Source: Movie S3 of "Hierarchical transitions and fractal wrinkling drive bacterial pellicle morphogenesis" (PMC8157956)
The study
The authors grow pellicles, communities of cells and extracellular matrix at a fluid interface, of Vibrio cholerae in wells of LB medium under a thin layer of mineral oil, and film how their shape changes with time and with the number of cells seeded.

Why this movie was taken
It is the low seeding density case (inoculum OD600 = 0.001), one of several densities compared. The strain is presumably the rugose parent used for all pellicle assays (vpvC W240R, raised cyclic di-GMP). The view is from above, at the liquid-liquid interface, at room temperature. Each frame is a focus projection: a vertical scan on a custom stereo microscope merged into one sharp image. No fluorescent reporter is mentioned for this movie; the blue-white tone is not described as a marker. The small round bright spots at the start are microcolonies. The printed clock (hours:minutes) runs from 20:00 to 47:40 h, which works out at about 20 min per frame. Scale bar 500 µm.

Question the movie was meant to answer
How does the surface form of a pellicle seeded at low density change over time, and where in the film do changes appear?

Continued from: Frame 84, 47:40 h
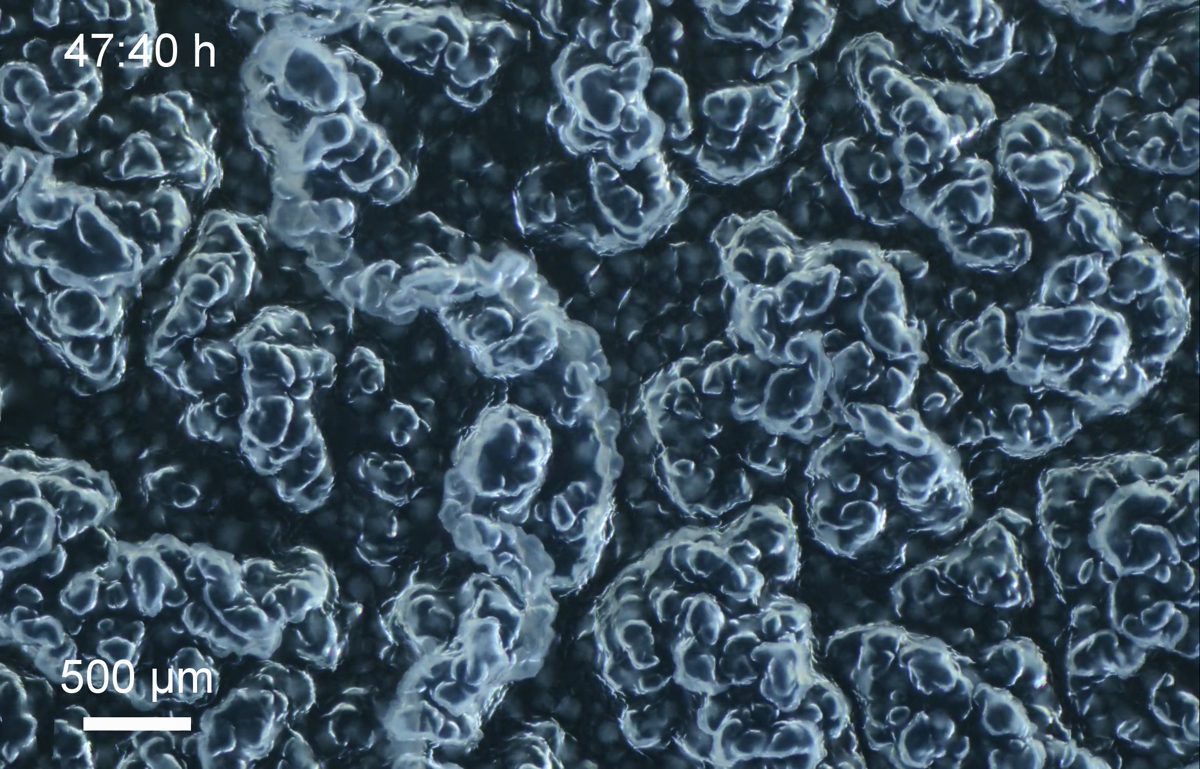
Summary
A *Vibrio cholerae* pellicle grows as cells bound in secreted matrix at the interface between LB and oil. Once continuous, it can behave as an elastic sheet that bends when growth adds more area than the interface can hold flat. At 20:00 h separate microcolonies could not carry stress over long distances. Through 31:00 h they widened by less than about 10%, while small clusters and haze filled the gaps, probably joining thick colonies through thinner, younger film. From about 29:00 h the film spread in plane, by roughly 10% in area between 31:00 and 34:40 h, mostly by widening of the gaps.

Bending began by about 32:20 h in one cluster, then at many colony borders from 33:20 h. By 37:40 h these short creases had fused into curved ridges up to about 2 mm long, drawing in film from both sides. By 40:40 h ridges bordered lobes mostly 0.5–1.5 mm across. From about 41:40 h creases inside the lobes joined into bumps of about 130–380 µm, and the ridge walls puckered. Until 47:40 h folding deepened mainly within these structures. Growth-driven compression is the likeliest cause, but stress was not measured.

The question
The movie answers the question clearly for timing and location, and partly for form. The surface goes from separate colonies (20:00, 27:20 h) to scattered creases (34:40 h), then linked ridges and lobes (40:40 h) and subdivided lobes (47:40 h). Changes appear first in narrow spaces between microcolonies, then concentrate along ridges and inside lobes, while many lanes stay comparatively flat with colonies visible. Deformation is therefore localised rather than uniform.

The companion movie seeded ten times denser (OD600 0.01) first shows smooth, roughly parallel undulations crossing many small colonies at about 21:40 h, which then sharpen into ridges. No such directional stage is detectable here, consistent with the authors' name for this case, the Bypass mode. One film per density cannot show how reliable the difference is. A top view gives neither height nor whether folds enter oil or LB, and oblique lighting may hide some creases.

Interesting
1. Before creasing, microcolony spacing grew by about 4% while the colonies did not measurably enlarge (31:00 to 33:40 h). Gaps may be both the growing and the weakest parts of the sheet. Confidence is moderate for the spreading and low for its cause, since soft seams could be stretched; tracer beads and a growth label would test it.

2. Second-level bumps span several microcolonies and form inside borders that move little. Seams may guide creases while stiffness and thickness set spacing. The two-step sequence is clear, its mechanism uncertain. At OD600 0.01, mutants lacking RbmA reach the ridge stage but not finer wrinkles (PMC9561665); filming them at this low density would show whether lobes form without bumps.

3. Lanes across the main arc, about 1.4 mm apart at 34:40 h, came closer by 100–115, 70–110 and 40–90 µm in the next three intervals, then by 25 µm or less, while folding continued. The fold may first draw in neighbouring film, then enlarge by its own growth. Confidence is high for the motion and low for the cause, since tilting could contribute; 3D imaging, and stopping growth midway, would test it.

4. The cluster that changed first, brightening from about 31:20 h, was already crowded at 20:00 h and later lay on the main arc. Local crowding may seed a long fold. Confidence is low, from one case; placing pre-grown colonies in forming films would test it.

